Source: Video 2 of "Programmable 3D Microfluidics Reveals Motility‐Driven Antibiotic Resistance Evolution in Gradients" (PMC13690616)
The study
The authors load Escherichia coli into one reservoir of a PDMS chip and antibiotic into another, open the migration channel joining them so that a gradient forms, image the bacteria, and retrieve those that reach the antibiotic reservoir for testing. They compare gentamicin, ciprofloxacin and ampicillin.

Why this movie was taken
It looks at bacteria inside the antibiotic reservoir loaded with gentamicin at 100 times the minimum inhibitory concentration (MIC 0.5 mg/L for this strain). The strain is E. coli MG1655 expressing the red fluorescent protein mRFP, shown in grey: bright spots and short rods are bacteria. Coloured lines, absent in the first frame, are cell trajectories from TrackMate tracking; by the methods, tracks with under 10 µm displacement were removed, so a cell without a line is not necessarily untracked. Single panel, epifluorescence, focused on the glass. 120 frames, 0.11 s apart, about 13 s. Scale bar 100 µm. The time since the channel was opened is not given.

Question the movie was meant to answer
What is the motility of bacteria in the reservoir at this gentamicin concentration?

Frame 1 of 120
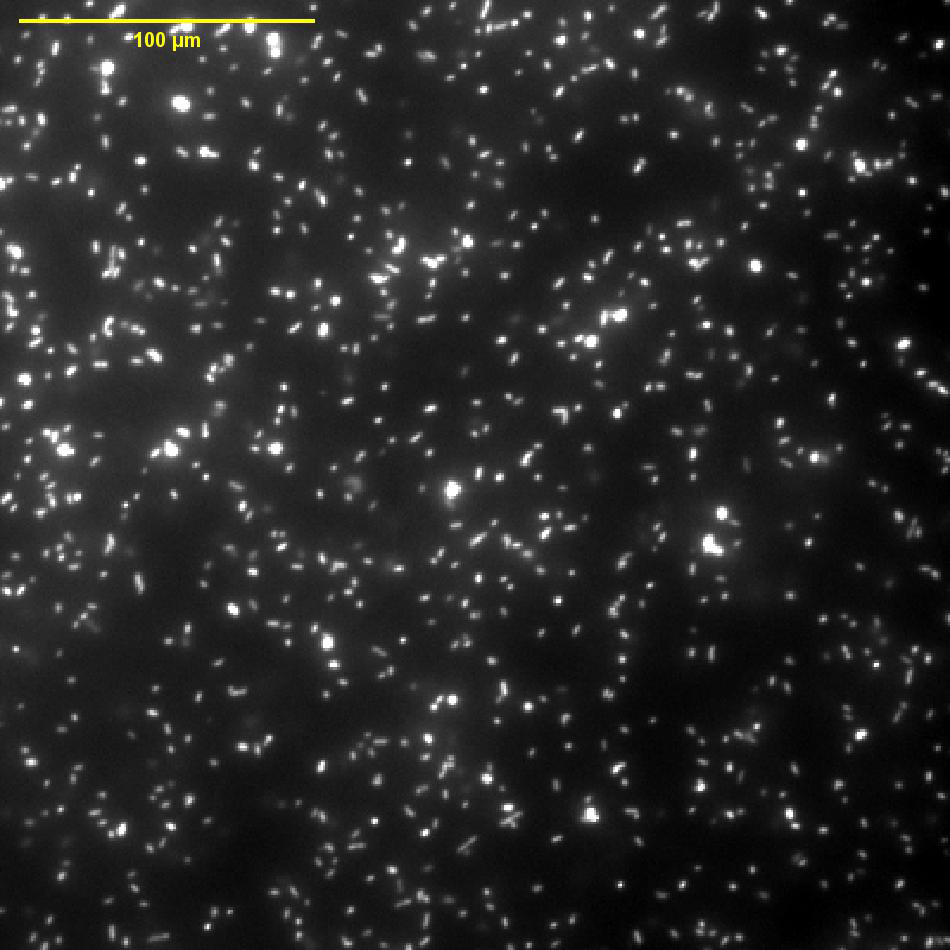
These E. coli sit in a gentamicin reservoir at 100 times the MIC (about 50 mg/L), and the question is whether they can still swim there. Normally, each cell turns several helical flagella with rotary motors powered by the proton-motive force, running at roughly 20 µm/s and tumbling to reorient. Gentamicin binds the 30S ribosomal subunit and causes mistranslation; the faulty proteins can then damage the membrane. The proton-motive force also matters for the drug, classically by driving its uptake, although work with aminoglycosides in E. coli found that voltage was needed for killing rather than for entry, and that treated cells first became more polarised, before large pores opened (PMC7406350). Flagella already built need no new protein to turn, so swimming could outlast the block on translation for as long as the membrane stays energised.

Many hundreds of cells have accumulated at or near the glass, mostly as separate rods a few micrometres long, with some brighter compact spots that are probably small clusters or cells standing on end. Blurred cells lie out of the focal plane. I see no obvious long filaments, so there is no sign of a widespread division block. mRFP shows where the cell bodies are, but it is stable and does not prove viability. A single frame cannot separate swimmers from stuck or drifting cells, nor show how they arrived; their motion must test that.

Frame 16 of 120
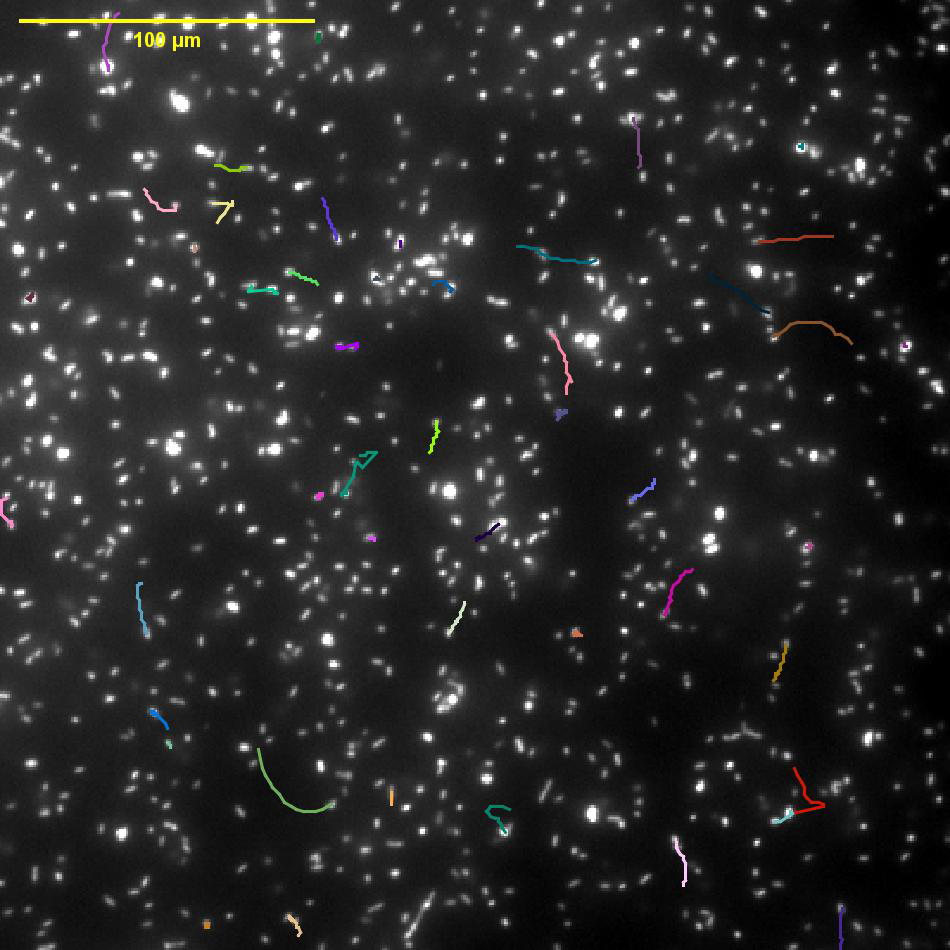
At least some of these E. coli still swim at about 100 times the MIC, so their flagellar motors, and the proton-motive force that drives them, have not yet failed. Over about 1.65 s several cells cover roughly 25–35 µm, about 15–20 µm/s, in the range of healthy swimming and far beyond Brownian motion. Neighbours run in opposing directions, which argues against flow. Several smooth paths, including the longest, bend the same way; E. coli near glass typically does this because body and flagellar bundle counter-rotate beside the wall.

Other tracks turn sharply, which may be tumbles, although swapped identities in this dense field could look alike. The brightest clusters stay put, probably stuck to the glass, while many untraced rods have also changed place, so the lines undercount movement. Swimming fits either motors built before exposure or too little drug uptake so far; with exposure time unknown, it shows neither resistance nor long-term survival.

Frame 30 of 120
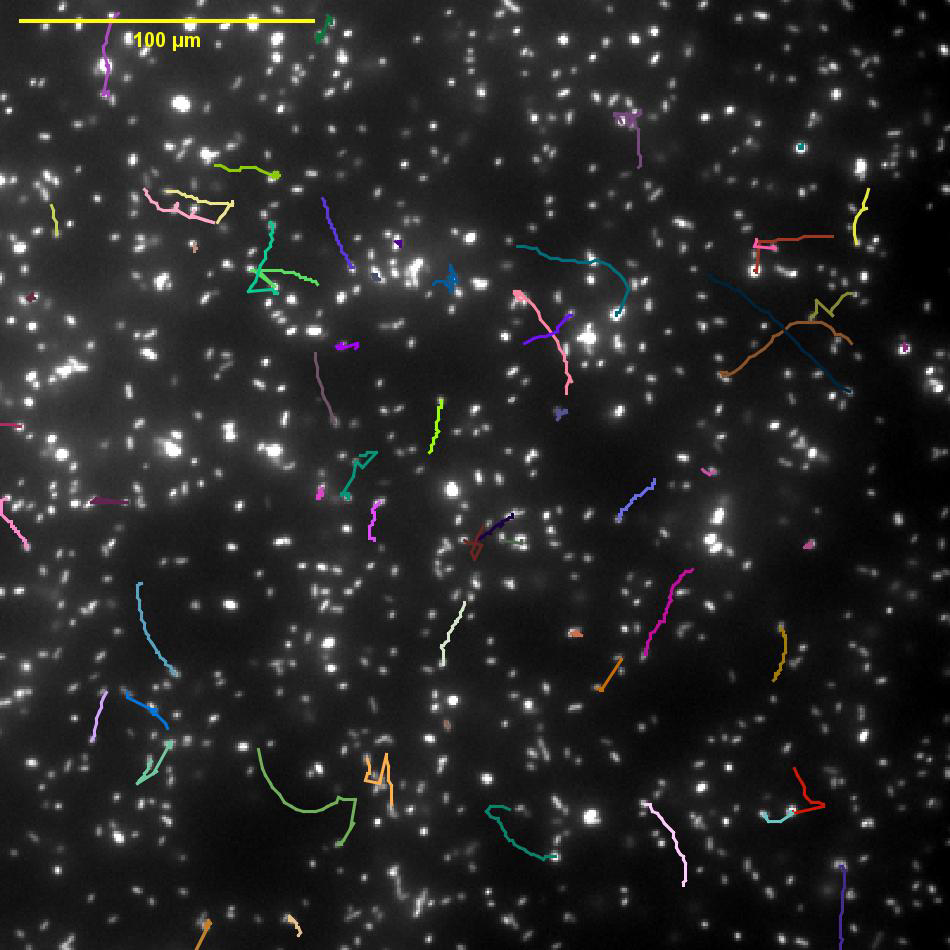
Many of these E. coli keep swimming, so through the first 3.3 s I see no sign of motor power failing. One cell runs nearly straight for another 38 µm in about 1.5 s, roughly 25 µm/s, slightly above the earlier estimate. Another, first tracked during this interval, runs at a similar speed. Such newly tracked swimmers may be arriving at the glass from the fluid above.

Most smooth arcs still turn in the same sense, supporting wall-guided swimming, but one long path bends the opposite way, so that rule is not absolute here.

Motion is also intermittent: a few cells run 10–20 µm, then jitter in place, one for about 1 s. That is longer than a typical tumble and may be brief sticking to the glass, or a track transferring to a stationary neighbour. Because fast and halted cells coexist, the halts alone cannot be read as gentamicin damage. Several angular turns include straight jumps and are doubtful as tumbles.

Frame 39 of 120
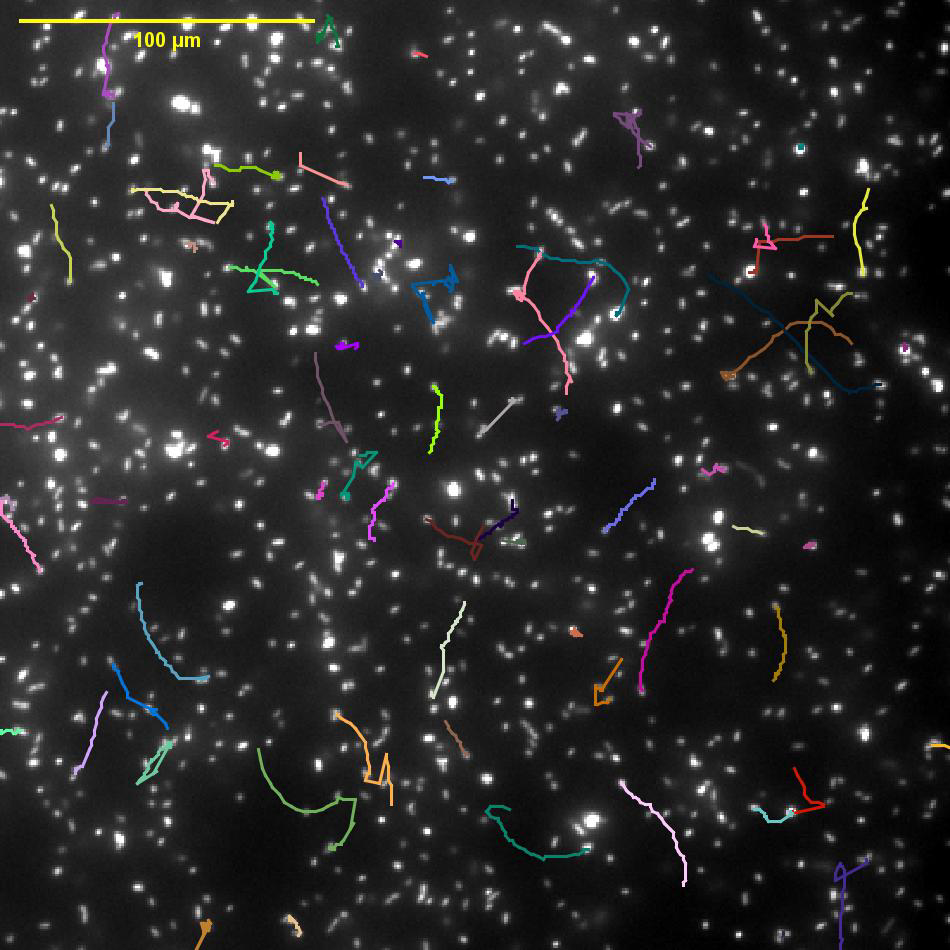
Many of these E. coli are still swimming at about 4.2 s, so their flagellar motors are still being powered. Cells on continuous paths advance about 10–20 µm in this 1 s interval, rather slower than the best runs earlier. That difference lies within normal cell-to-cell variation, and the spread of speeds across untraced cells has not shifted, so it gives no evidence that gentamicin is draining their membrane energy.

Several extended arcs keep curving counterclockwise as displayed, including one cell that swam nearly straight before turning. This strengthens the case for wall-guided swimming; the sense would fit viewing through the glass, though the optical geometry is not given.

One track that had paused beside the upper bright clusters seems to resume and moves about 16 µm away. Here a swimmer comes up from below, meets the paused cell and its neighbours, and leaves along this line, so the departure is probably that swimmer's run and says little about how long cells stick. Other tracked cells remain halted, some beside bright clusters.

A few straight jumps imply about 70 µm/s, too fast for E. coli, and are probably linking errors, so those corners should not be counted as tumbles.

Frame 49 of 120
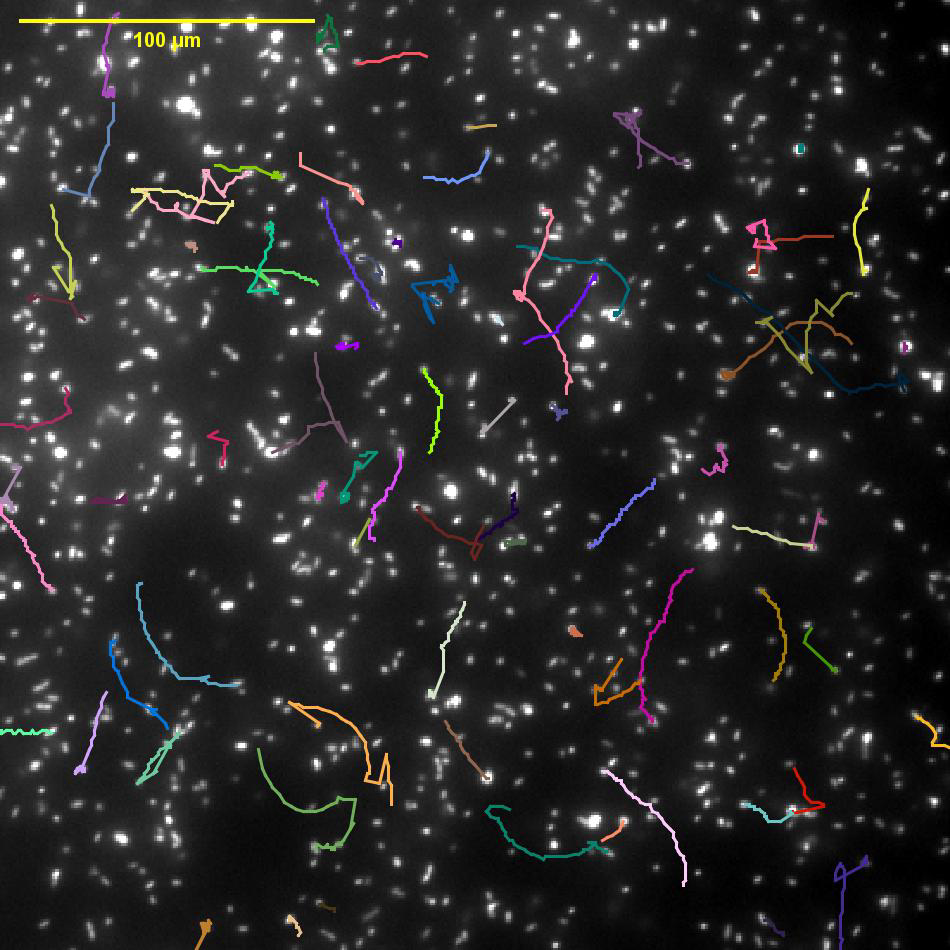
Many of these E. coli are still propelling themselves at about 5.3 s, so gentamicin has not visibly silenced their motors over this interval. One cell near the top covers about 19 µm in 1.1 s, roughly 17 µm/s, and newly traced swimmers keep appearing. Several paths again bend counterclockwise as displayed, as wall-guided swimming would produce.

The track that left its pause advances about another 13 µm, but it most likely follows a cell that was never halted. Elsewhere a swimmer reaches a nearly stationary cell just as that cell's track departs at an angle. The likelier reading is again that the swimmer passed by and the two identities were exchanged, so an apparent release or sharp turn needs an unobstructed path, and an emptied resting place, to be convincing.

Several earlier runners barely advance now, including one beside a bright cluster. Adhesion, contact with neighbours or motor slowing could each explain this. The fuller web of lines reflects accumulated history, not rising motility.

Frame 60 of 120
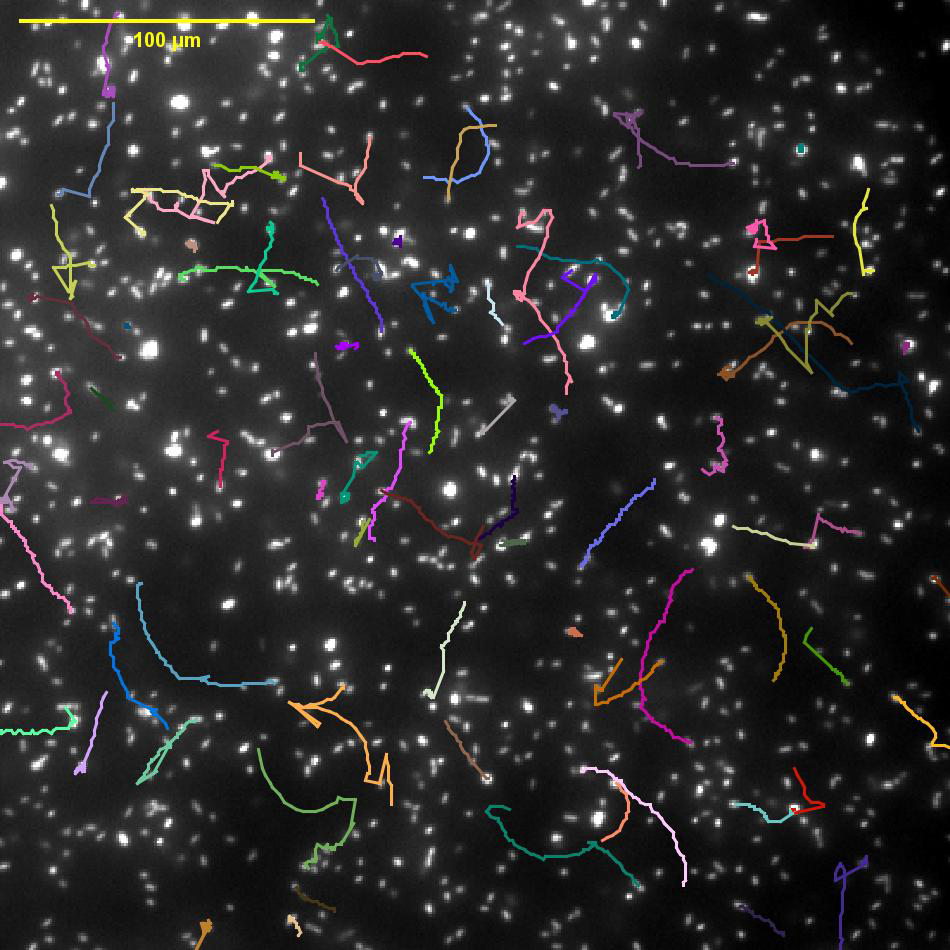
Many of these E. coli keep swimming at about 6.5 s, halfway through the movie, so gentamicin has still not visibly shut down the motors as a group. Several cells advance smoothly by 15–25 µm over 1.2 s, the fastest at roughly 20 µm/s, while others creep steadily at about 6–8 µm/s. Most creepers hold almost straight paths, but one above the centre is bending slowly counterclockwise. This spread could reflect different motor energy, drag from the glass or motion partly out of plane; without an untreated comparison it cannot be assigned to the drug.

Three separate swimmers near the top and bottom now complete hook-shaped counterclockwise turns, each bending through about 90° or more without a halt. That smooth, shared handedness favours wall-guided circling over tumbling.

Near the bottom, one of these arcs carries on from where an earlier swimmer's track stalled, and that stalled track then leaves at an angle. The tracker probably swapped two cells there, so this is weak evidence for a tumble. Other tracked cells stay halted throughout.

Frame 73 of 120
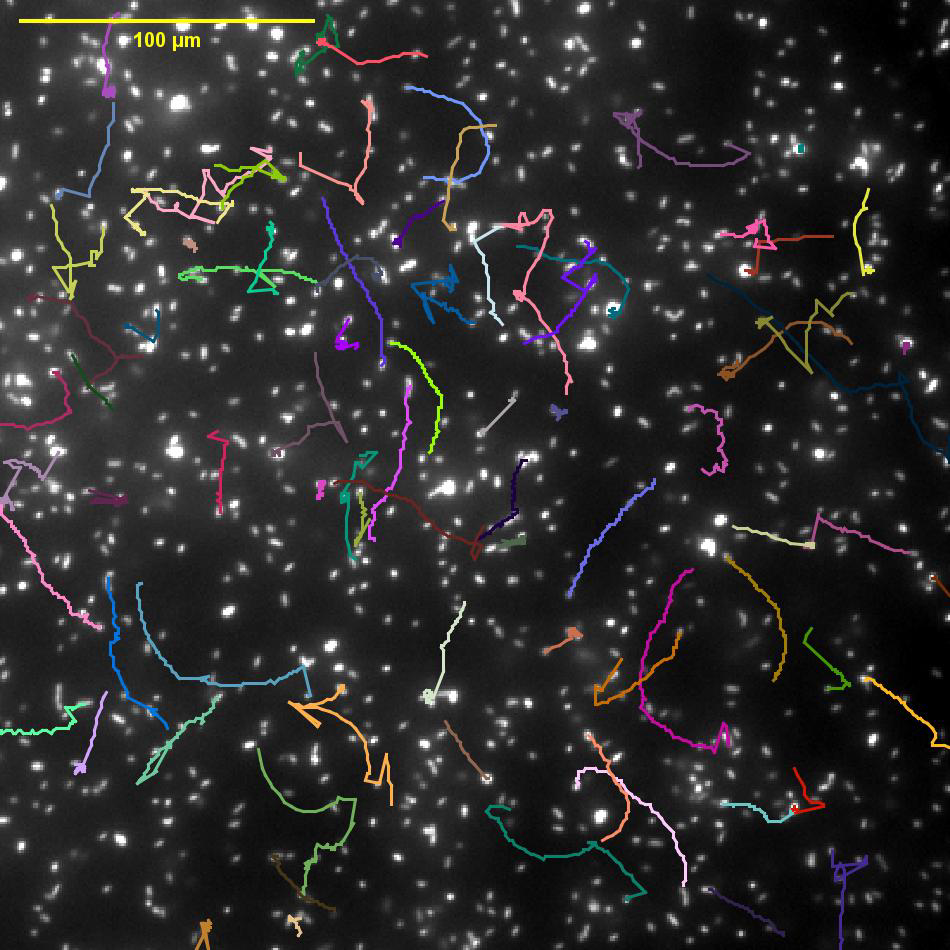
Many of these E. coli are still powering their flagella at about 7.9 s, with no collective slowdown. The clearest wall-guided turn so far comes from a cell near the top: it swims another 22 µm or so in 1.4 s (about 15 µm/s) and completes a smooth U-turn about 30 µm across. In other work, E. coli circling beside glass follow arcs of this size. Several more swimmers extend counterclockwise bends, so this handedness is now well supported.

Some cells keep advancing steadily at only about 6–8 µm/s, which suggests persistent differences in thrust or wall drag rather than brief stalls. Without an untreated control, these cannot be assigned to gentamicin.

Two tracks leave cells that had been nearly stationary, one above the centre by about 20 µm and one below it. Neither is a release from the glass: the halted cell is still in its place afterwards. Below the centre a swimmer comes in from the side, brushes past the halted cell and carries the line away; above it, a fainter cell slips out of a bright group that stays. The halted cells therefore remain halted, and the population stays mixed.

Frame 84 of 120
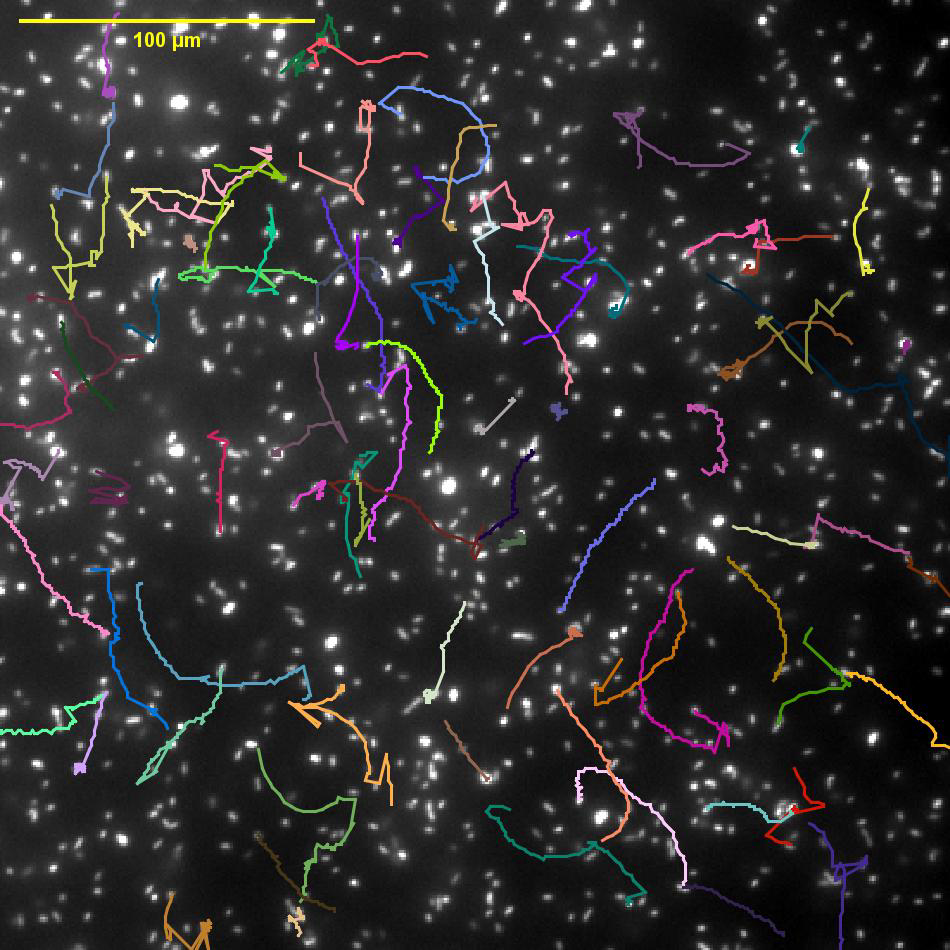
Many of these E. coli still swim at about 9.1 s, and their runs remain fast. One swimmer just above the centre covers about 28 µm in 1.2 s (roughly 23 µm/s) on an almost straight path, and another below the centre runs about 23 µm in a smooth counterclockwise curve. Both lines begin at long-stalled cells, but those cells did not let go. Each swimmer came in from elsewhere and ran past a halted cell, which stayed where it was, so the tracker joined a mover to a resident. These tracks show active motors in the swimmers and say nothing about what holds the halted cells.

The cell that made the U-turn near the top does not close a loop. It carries on past the end of its arc and straightens, at about 10 µm/s, while its track jumps at a sharp corner to a different cell. The corner is therefore no tumble; the straightening could mean that the swimmer is leaving the wall.

Two steady creepers have slowed to about 3–5 µm/s. Wall drag, contact or falling motor drive could explain this, and other slow swimmers show no matching decline.

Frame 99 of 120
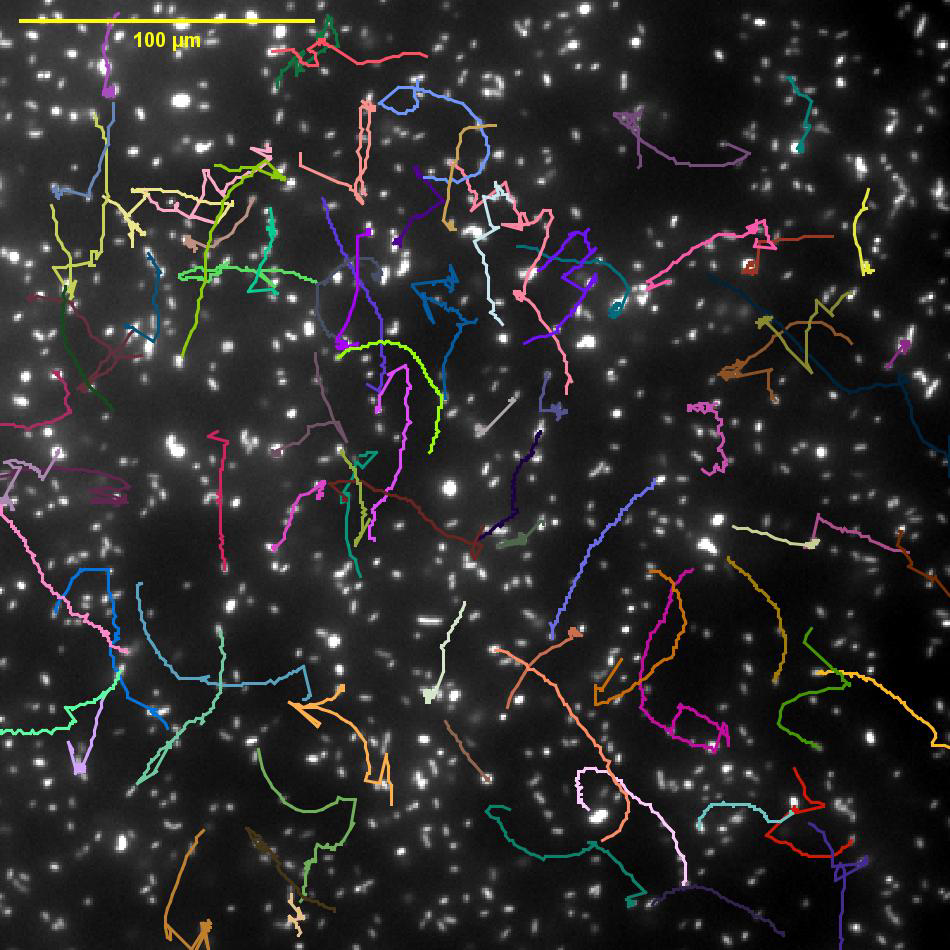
Many of these E. coli keep their flagella powered at about 10.8 s, with the quickest runs still near 20 µm/s: one cell left of centre covers about 31 µm in 1.65 s. Wall-guided circling persists, as several swimmers continue or complete counterclockwise U-turns, including one toward the left edge that has swum up, across and back down. A slow swimmer just above the centre, at about 6 µm/s, is well into its own counterclockwise arc, so wall guidance acts on slow cells as well as fast ones. The track near the top also closes a small loop about 12 µm across, but it now follows a different, slower cell among close neighbours, so its tightness cannot be read as one swimmer changing its curvature.

The slow, nearly straight swimmers left and right of centre still advance, at about 8 and 6 µm/s, so they show no progressive loss of drive.

One nearly stationary track departs by about 26 µm, yet the resting cell is still in place afterwards, so a passing swimmer took over its line. Because tracks displaced under 10 µm were removed, many halted tracks on display may be there only because of such swaps. Cells that never move are under-represented, and the lines alone cannot give the motile fraction.

